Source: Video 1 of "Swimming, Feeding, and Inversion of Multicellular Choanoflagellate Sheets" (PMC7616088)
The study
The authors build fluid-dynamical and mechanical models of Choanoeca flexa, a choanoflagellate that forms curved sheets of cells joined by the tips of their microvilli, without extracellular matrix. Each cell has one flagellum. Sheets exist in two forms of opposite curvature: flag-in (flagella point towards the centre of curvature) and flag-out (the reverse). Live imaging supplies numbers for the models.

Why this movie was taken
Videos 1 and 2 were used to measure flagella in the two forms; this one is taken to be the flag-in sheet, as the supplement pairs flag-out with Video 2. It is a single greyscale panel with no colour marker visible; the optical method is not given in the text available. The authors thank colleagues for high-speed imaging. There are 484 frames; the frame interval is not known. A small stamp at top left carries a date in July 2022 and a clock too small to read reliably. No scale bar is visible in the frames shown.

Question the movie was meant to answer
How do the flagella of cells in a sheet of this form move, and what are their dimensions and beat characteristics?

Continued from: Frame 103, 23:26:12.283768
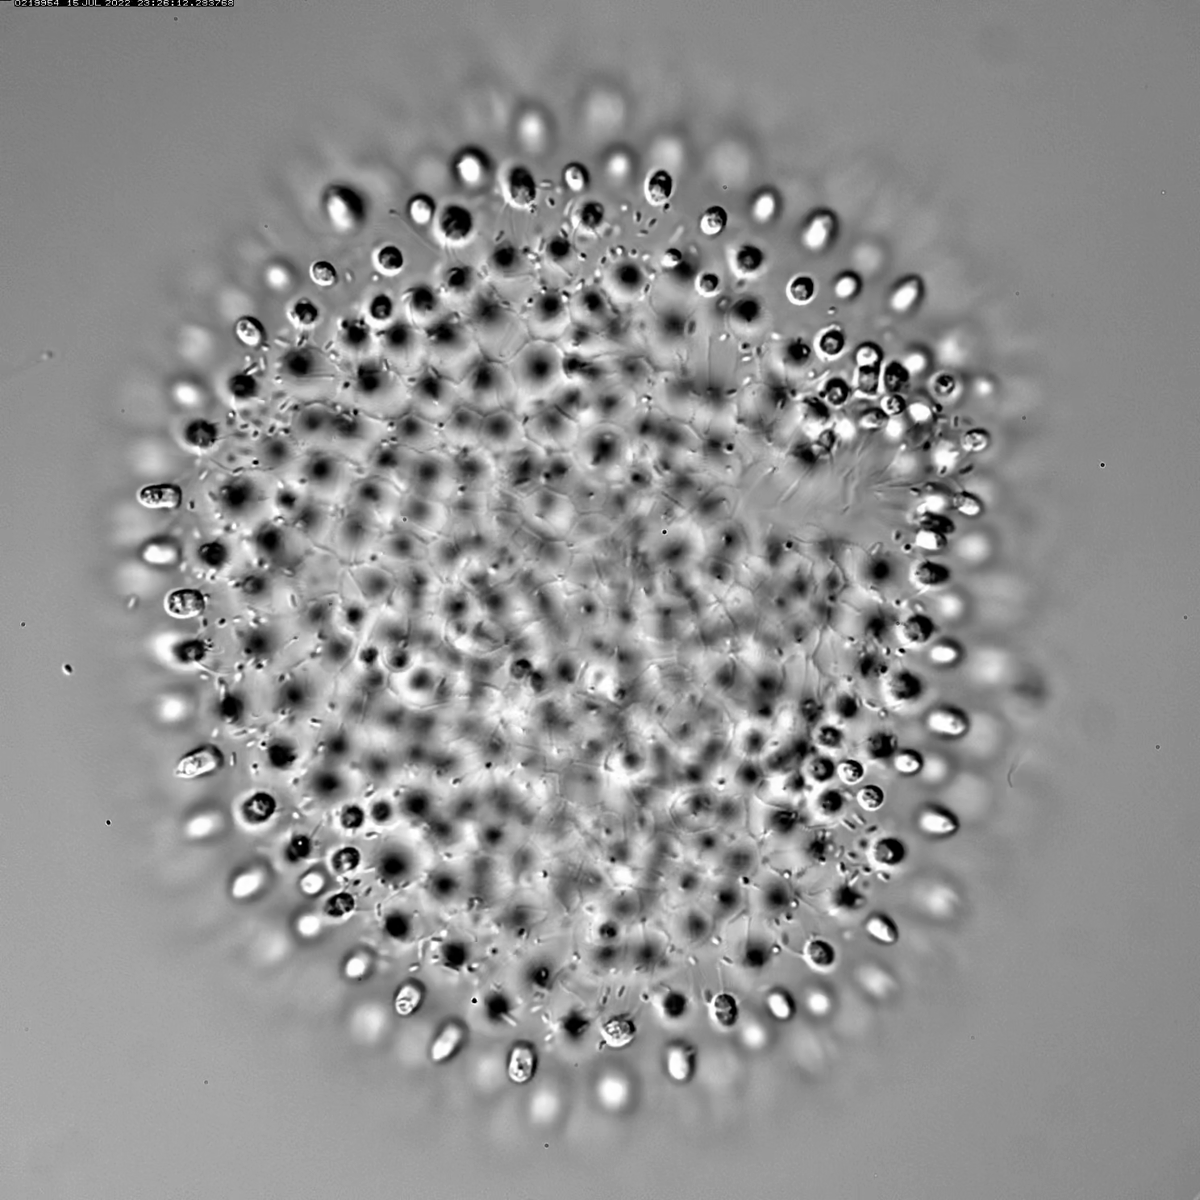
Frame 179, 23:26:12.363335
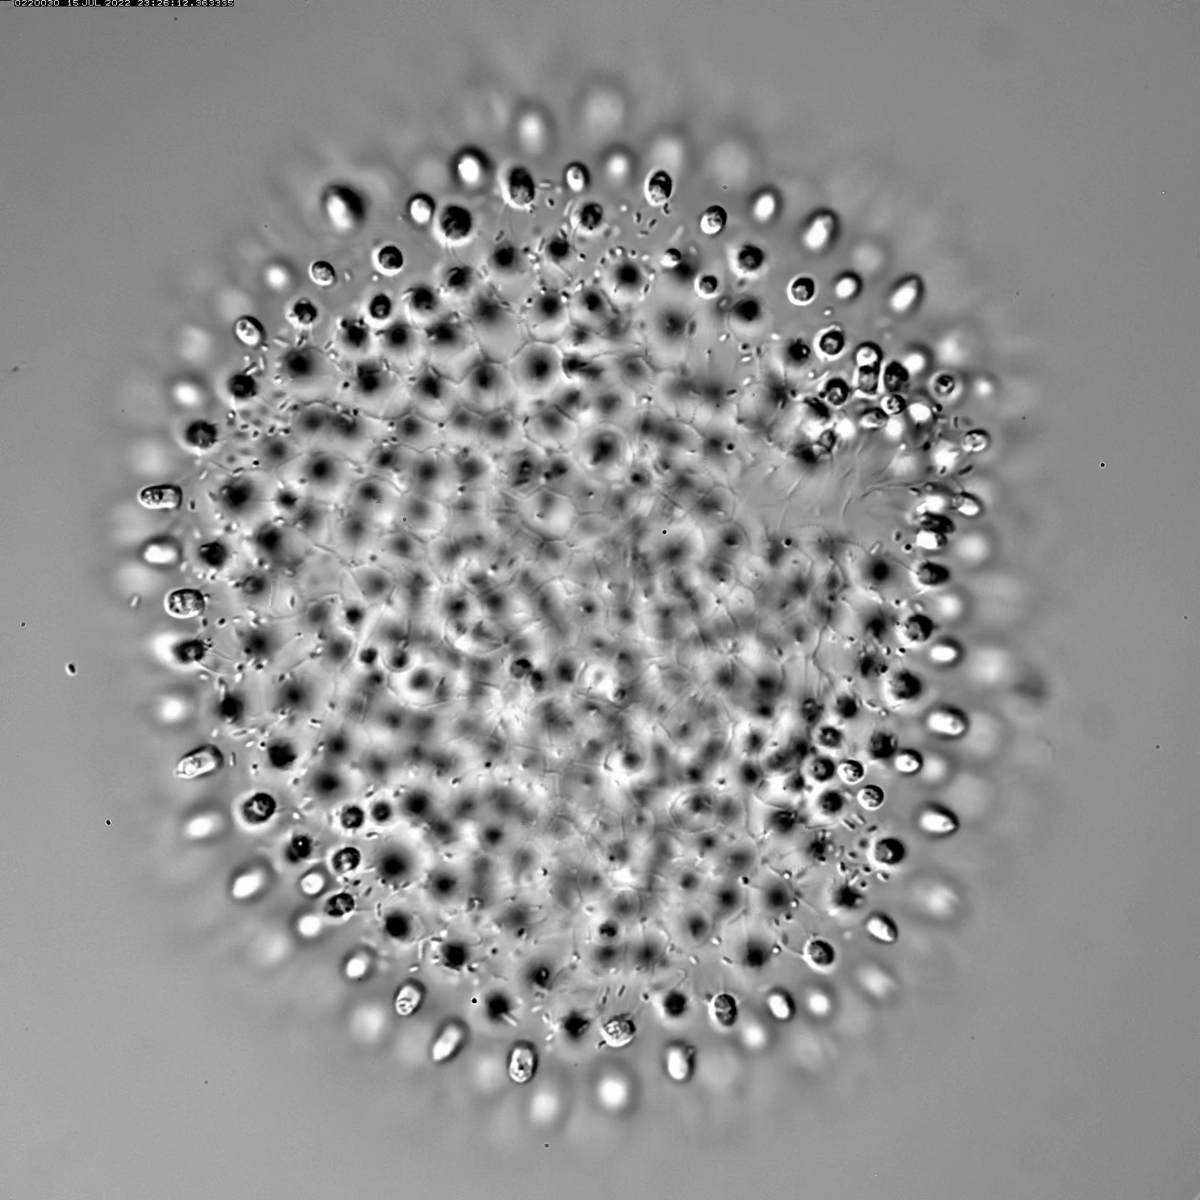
The flagella keep beating rhythmically while the flag-in sheet holds its shape, now for about 186 ms. In the upper opening the same flagellum sent three more bends inward over this 80 ms, about 24 ms apart, close to 42 Hz. In the main gap the filaments beside the rim cells gathered into curves, opened out, then curved together again roughly 20 ms later, yet one long flagellum in the middle swung across and back more slowly, in about 35–40 ms. Flagella with such different periods cannot stay in step, so the gathering is probably their curves overlapping in projection rather than coordinated beating.

Rim cells, collar junctions and most rods beside the rim stayed put, showing that the linked collars withstand repeated forcing without net deformation.

Evidence for flow remains weak. The particle and small rod by the flank opposite the gap crept a little further inward, while fixed dots near them did not move at all and are probably dirt in the optics. Farther up that flank, a filament at the edge of the field flashes into view about every 18 ms, each time with a bend running toward the sheet. It is probably the flagellum of a separate, stationary cell outside the field, beating faster than the colony flagellum in the upper opening.

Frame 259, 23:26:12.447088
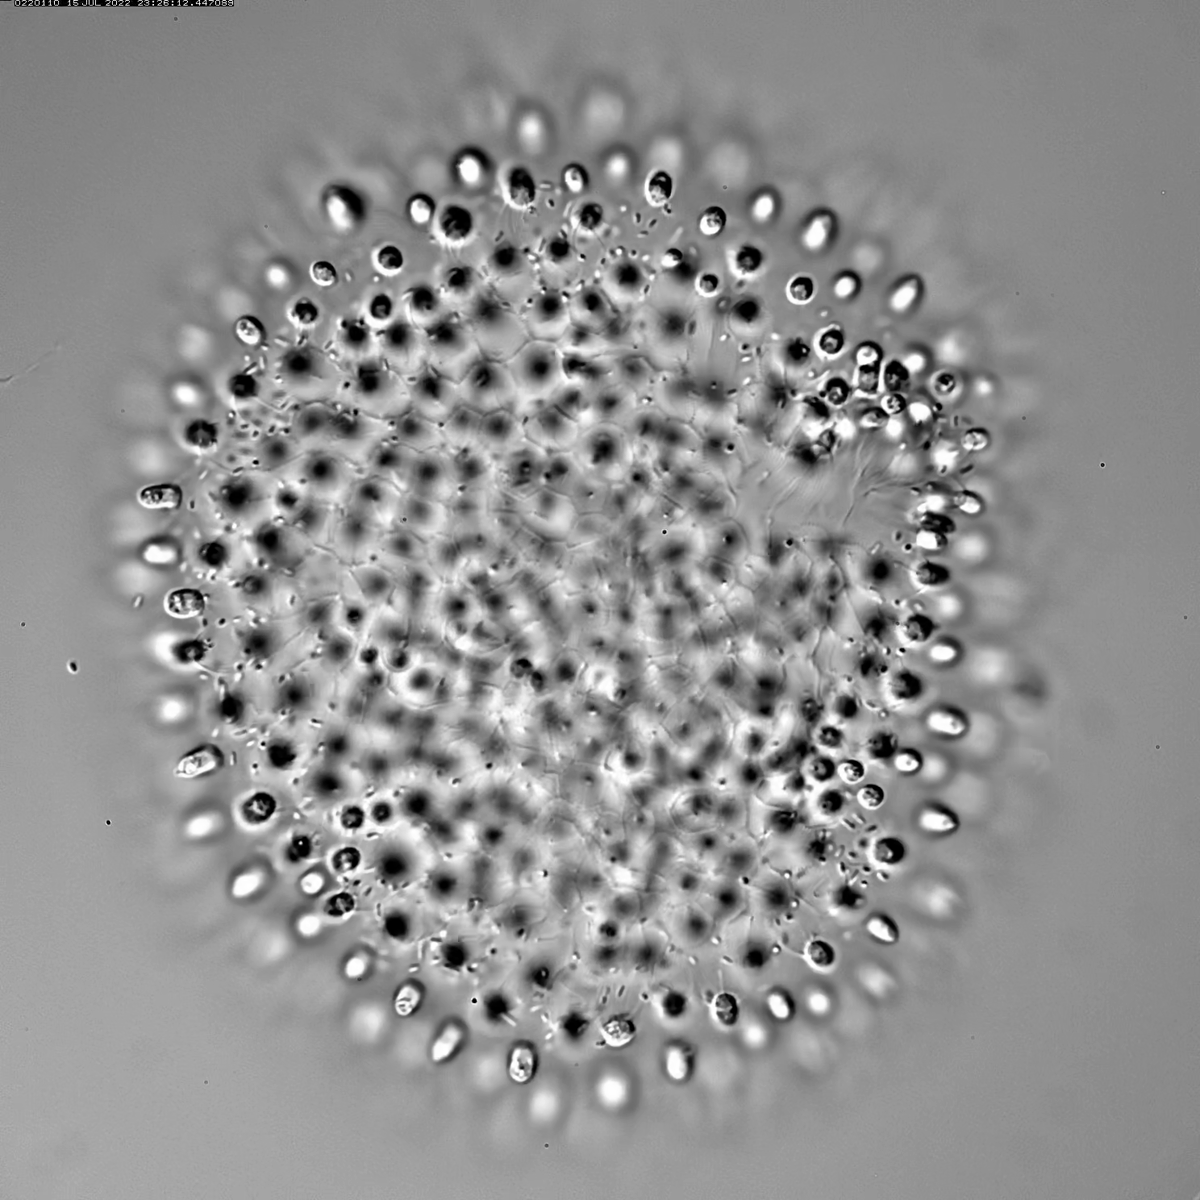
The flag-in sheet keeps pumping at a steady shape. After about 270 ms, and roughly eleven beats of the upper-opening flagellum, rim cells, collar junctions and most collar-side rods hold the same arrangement, so there is still no sign of inversion.

The flagella are not all in phase, because they do not all share a period. In this interval the upper-opening flagellum again sent a bend inward about every 24 ms, while the long flagellum in the middle of the main gap took about 35 ms per swing. In the last beat-length stretch, the upper filament was sharpest partway through and then faded, while those in the main gap drew into oblique bundles nearer the end. Each cell probably sets its own rhythm, as in rosette colonies of another choanoflagellate, *Salpingoeca rosetta*, whose flagella beat without measurable correlation (PMC7616083).

On the flank opposite the main gap, the particle crept inward again, by less than a tenth of a cell length. Repeated inward steps favour feeding flow, but Brownian motion could supply much of this one. Farther up, the separate flagellum at the edge of the field still beats from the same place, so the cell that owns it is not swimming past.

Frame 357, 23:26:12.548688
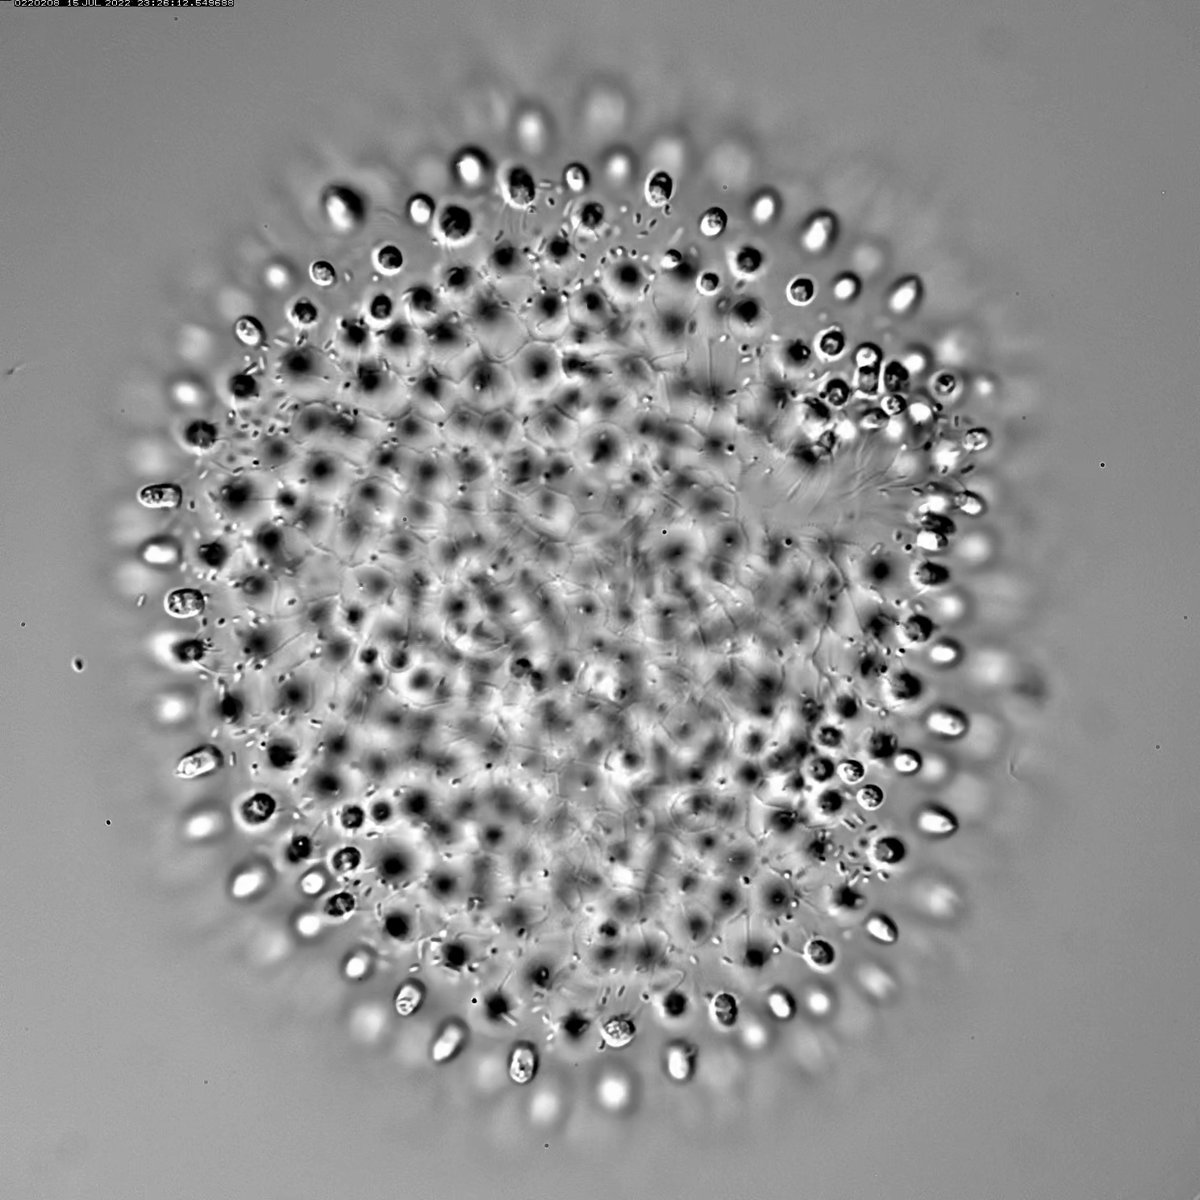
The flag-in sheet keeps pumping at a steady beat and steady shape. After about 373 ms its rim cells, collar junctions and most collar-side rods hold the same arrangement, so there is still no inversion. The upper-opening flagellum sent four more bends inward in this interval, about 24 ms apart, which gives 41 Hz. An almost unchanged rhythm after some 15 beats suggests a stable dynein-driven cycle in this cell. The long flagellum in the main gap meanwhile still took about 35–40 ms per swing, so the difference between cells persists.

Support for feeding flow grows slightly: the largest particle on the flank opposite the main gap moved inward again, gradually, by about a seventh of a cell length. Repeated steps in one direction fit water drawn toward the collars better than Brownian motion, though an outside current could do the same. The small rod nearer the rim moved the same way more slowly, which does not separate the two.

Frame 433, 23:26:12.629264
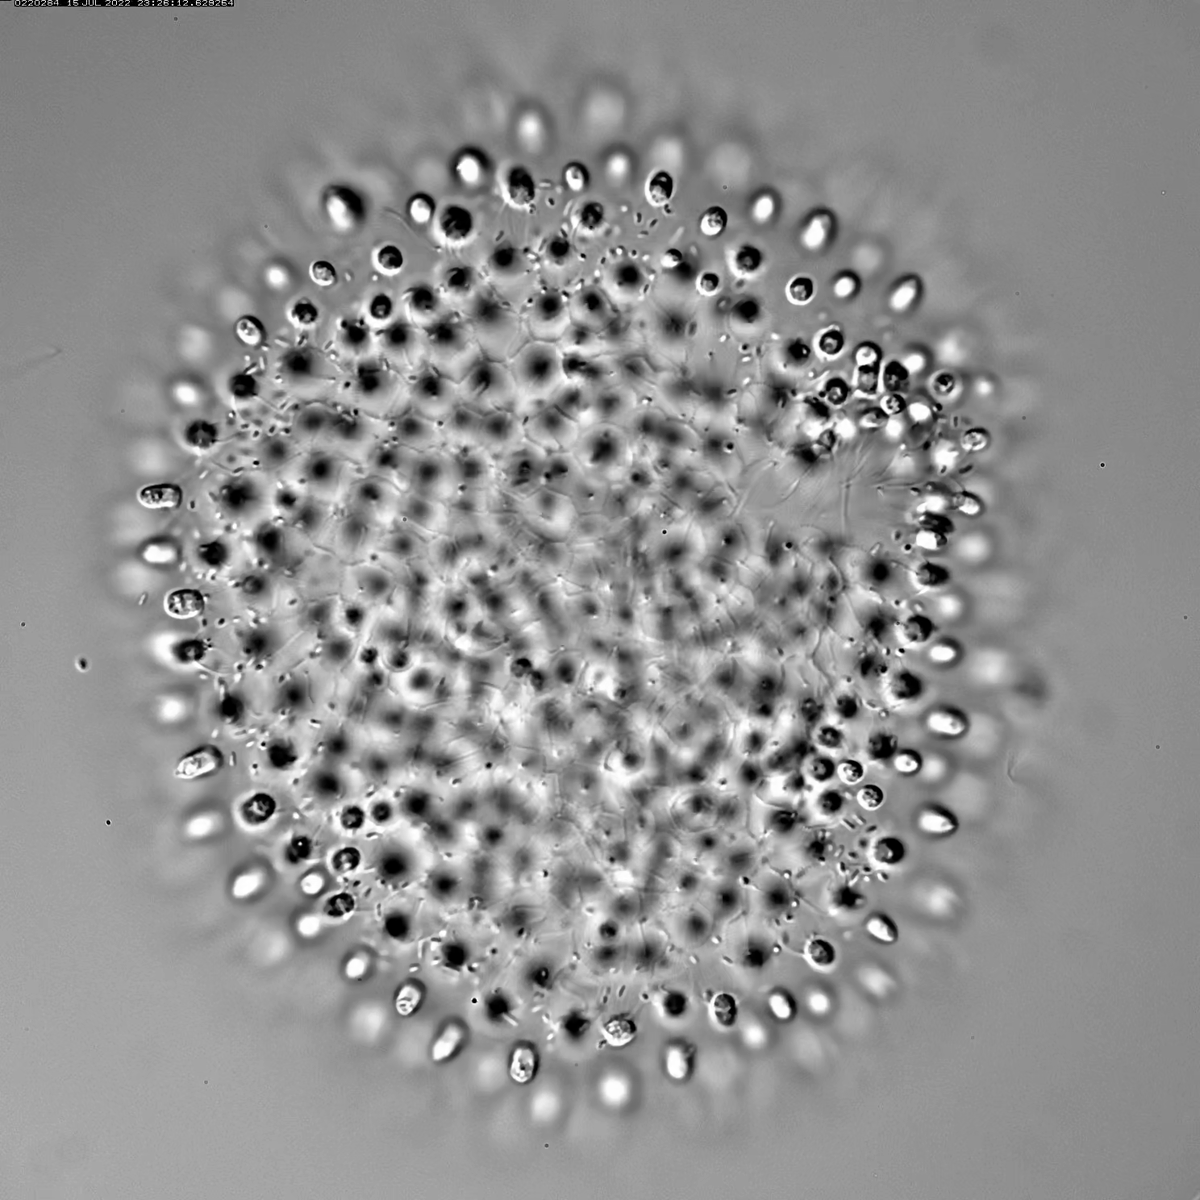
The flag-in sheet is still working at a steady state: after about 452 ms its rim cells, collar junctions and most collar-side rods keep the same arrangement, with no sign of inversion. Over the last 24 ms or so, the upper-opening flagellum went from faint to clear and faded again, while those on the interior side of the main gap returned to a similar set of oblique curves. The upper flagellum's bends again ran inward about 24 ms apart, close to 41 Hz, probably sustained by dynein motors. Several gap flagella show more than one bend, which fits the travelling waves seen in the upper opening, although overlap hides their direction.

The large particle outside the opposite flank moved inward again, by about a tenth of a cell length, which adds modestly to the case for feeding flow. The separate flagellum at the edge of the field, farther up that flank, beats on from the same place. It marks a neighbouring cell rather than moving water, so it is no flow tracer, although that cell's own stirring could contribute a little to the drift.

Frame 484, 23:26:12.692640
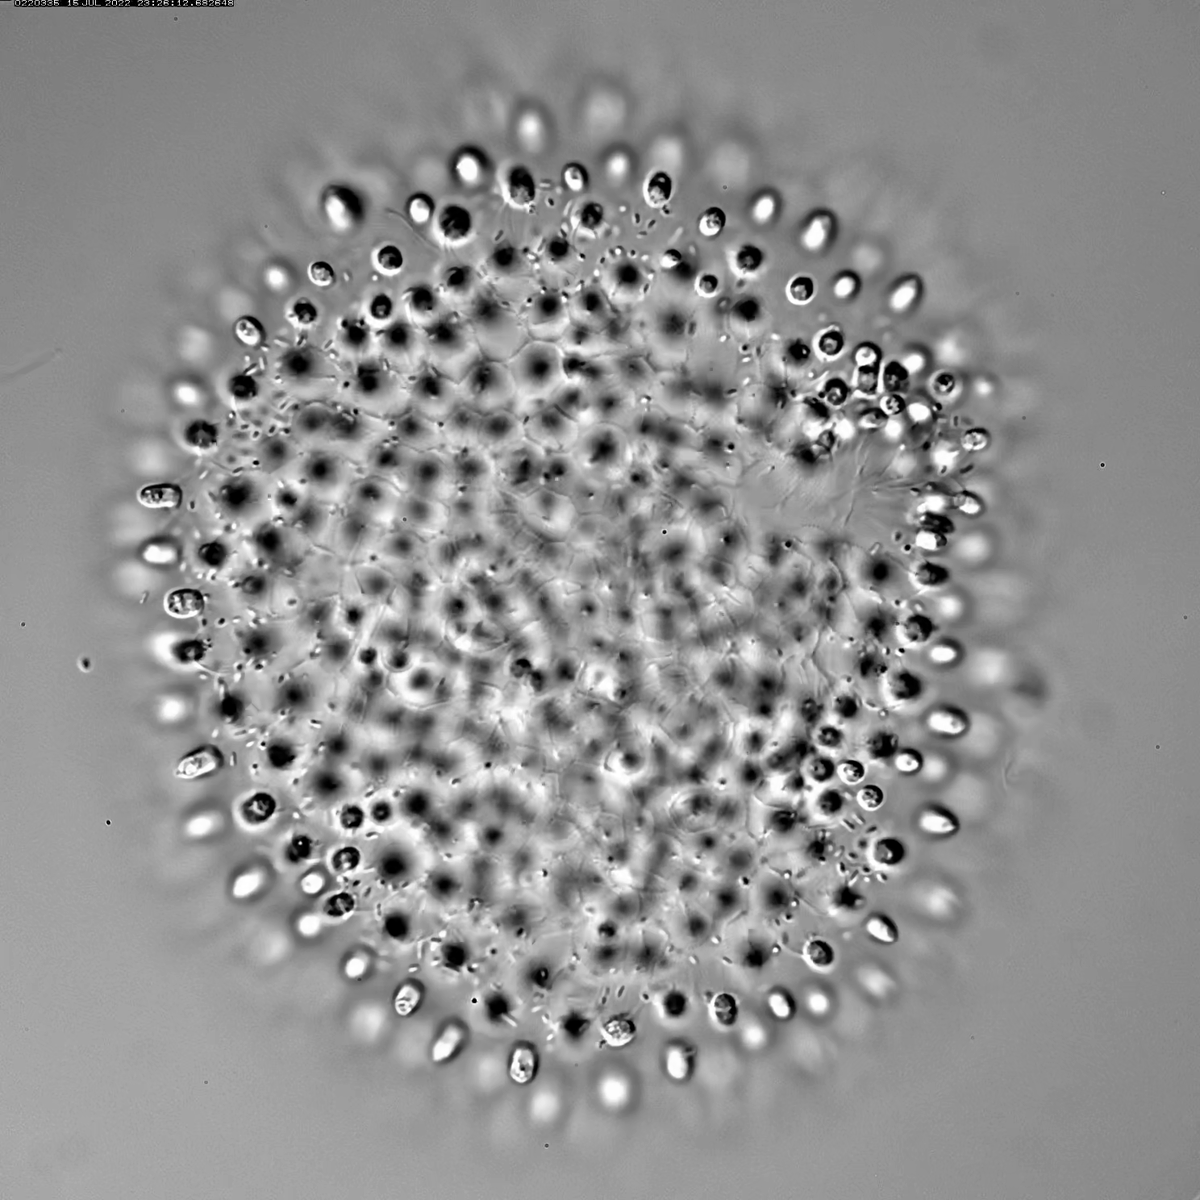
The flag-in sheet is still pumping steadily. After about 506 ms, or some 21 beats of the upper-opening flagellum, its cell bodies and collar junctions keep their arrangement, and most collar-side rods remain in place, so there is no inversion. Over the last 24 ms or so, the upper flagellum rose from barely visible to clearest about midway, then faded out, one full appearance that again fits roughly 40 Hz. The flagella in the main gap kept reshaping throughout, spreading into fans by the rim cells and returning to oblique curves.

The sheet is not perfectly rigid: across the recording, most rim cells rock by about 1% of their length, mostly at 36–46 Hz, each probably shaken by its own flagellum. Neighbours rock partly together and distant cells independently, which suggests that the linked collars pass motion on over a few cells.

The large particle outside the opposite flank moved inward by slightly less than a tenth of a cell length. Its recent steps amount to a little over one cell length per second, a fairly consistent drift that favours feeding flow, though one particle cannot rule out a background current. Farther up that flank, the separate flagellum repeatedly appeared and faded in the same place; its cell lies outside the field.

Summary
The *Choanoeca flexa* sheet acts as a steady pump: flagella beat rapidly on cells whose linked collars form a nearly rigid cup on this timescale. Filaments in the main gap and upper opening changed shape within milliseconds from the start. One flagellum in the upper opening beat about 21 times in 506 ms, every 24.2 ms (41–42 Hz), its bends running from the rim toward the interior. Gap flagella have steady but different rhythms, about 28–48 Hz, probably driven by axonemal dynein.

Cell bodies and polygonal collar junctions kept their arrangement, and no inversion began. Most rim cells rock by about 1% of their length, mostly at 36–46 Hz. Nearly all rods beside the rim stayed put, as expected of bacteria held on collars.

From the start to 506 ms, one particle outside the flank opposite the gap moved about half a cell length inward, at roughly one cell length per second. This fits the feeding flow known from other work, in which inward-pointing flagella draw water through the collars, but a background current remains possible.

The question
The movie answers much of it. Flagella lie mainly on the inner side of the rim cells, as expected for flag-in, whereas in the companion flag-out movie many stick outward. The upper-opening flagellum is clear at 12.283768 and 12.549688 but faint at 12.194780 and 12.682648, and its continuous record gives a single-flagellum frequency of 41–42 Hz. Rim cells rock at 41 ± 3 Hz (about 65 sites). Both agree with the authors' 45 ± 4 Hz for this form. Its bends advance about 1.5 cell lengths per beat, an apparent wavelength in the focal plane. Visible gap segments span about two cell-body lengths, a minimum because flagella leave focus. Without a scale bar I cannot give micrometres, and I did not measure amplitude.

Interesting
1. Flagella of one sheet keep different frequencies: neighbouring places in the gap hold about 28, 37 and 43 Hz in both halves of the movie. The repeated gathering of gap flagella is therefore probably overlap in projection, not lasting synchrony, as in *Salpingoeca rosetta* colonies, whose flagella are uncorrelated (PMC7616083). Confidence is high for unequal rhythms, moderate for no coordination at all. Tracing identified flagella from base to tip in three dimensions would test it.

2. Rim cells rock partly in step with neighbours, a correlation that falls from about 0.5 between adjacent cells to none across the sheet. Linked collars probably transmit each beat over a few cells; shared fluid motion could do it too. I am confident of the local pattern, less of its cause. Cutting microvillar links, or stopping single flagella, would separate them.

3. A small rod near the inward-drifting particle also approached the rim, while collar-side rods stayed fixed. Together they could show delivery and retention of prey. However, both drift in almost the same direction on one flank, and particles approach parts of the flag-out sheet as well, so inward drift is not unique to flag-in. Passive beads around active sheets and sheets with stopped flagella would separate pumping from current or swimming; longer imaging would show whether rods are engulfed.

4. Two flagella outside the rim beat faster, near 58–60 Hz. One runs its waves toward the sheet from beyond the field; the other lies beside a blurred body next to the gap-side rim. They probably belong to separate cells, perhaps freer of the colony's load. The rate is clear, the owners are not; a wider field and focal stack would show them.

5. Cells crowd beside the main gap, some apparently touching or overlapping, unlike the spaced cells elsewhere on the rim. This could be a fold, the cup's edge, a tear or recent division. The crowding is clear, its cause is not. A focal stack with membrane and actin labels, plus time-lapse over hours, would distinguish these.

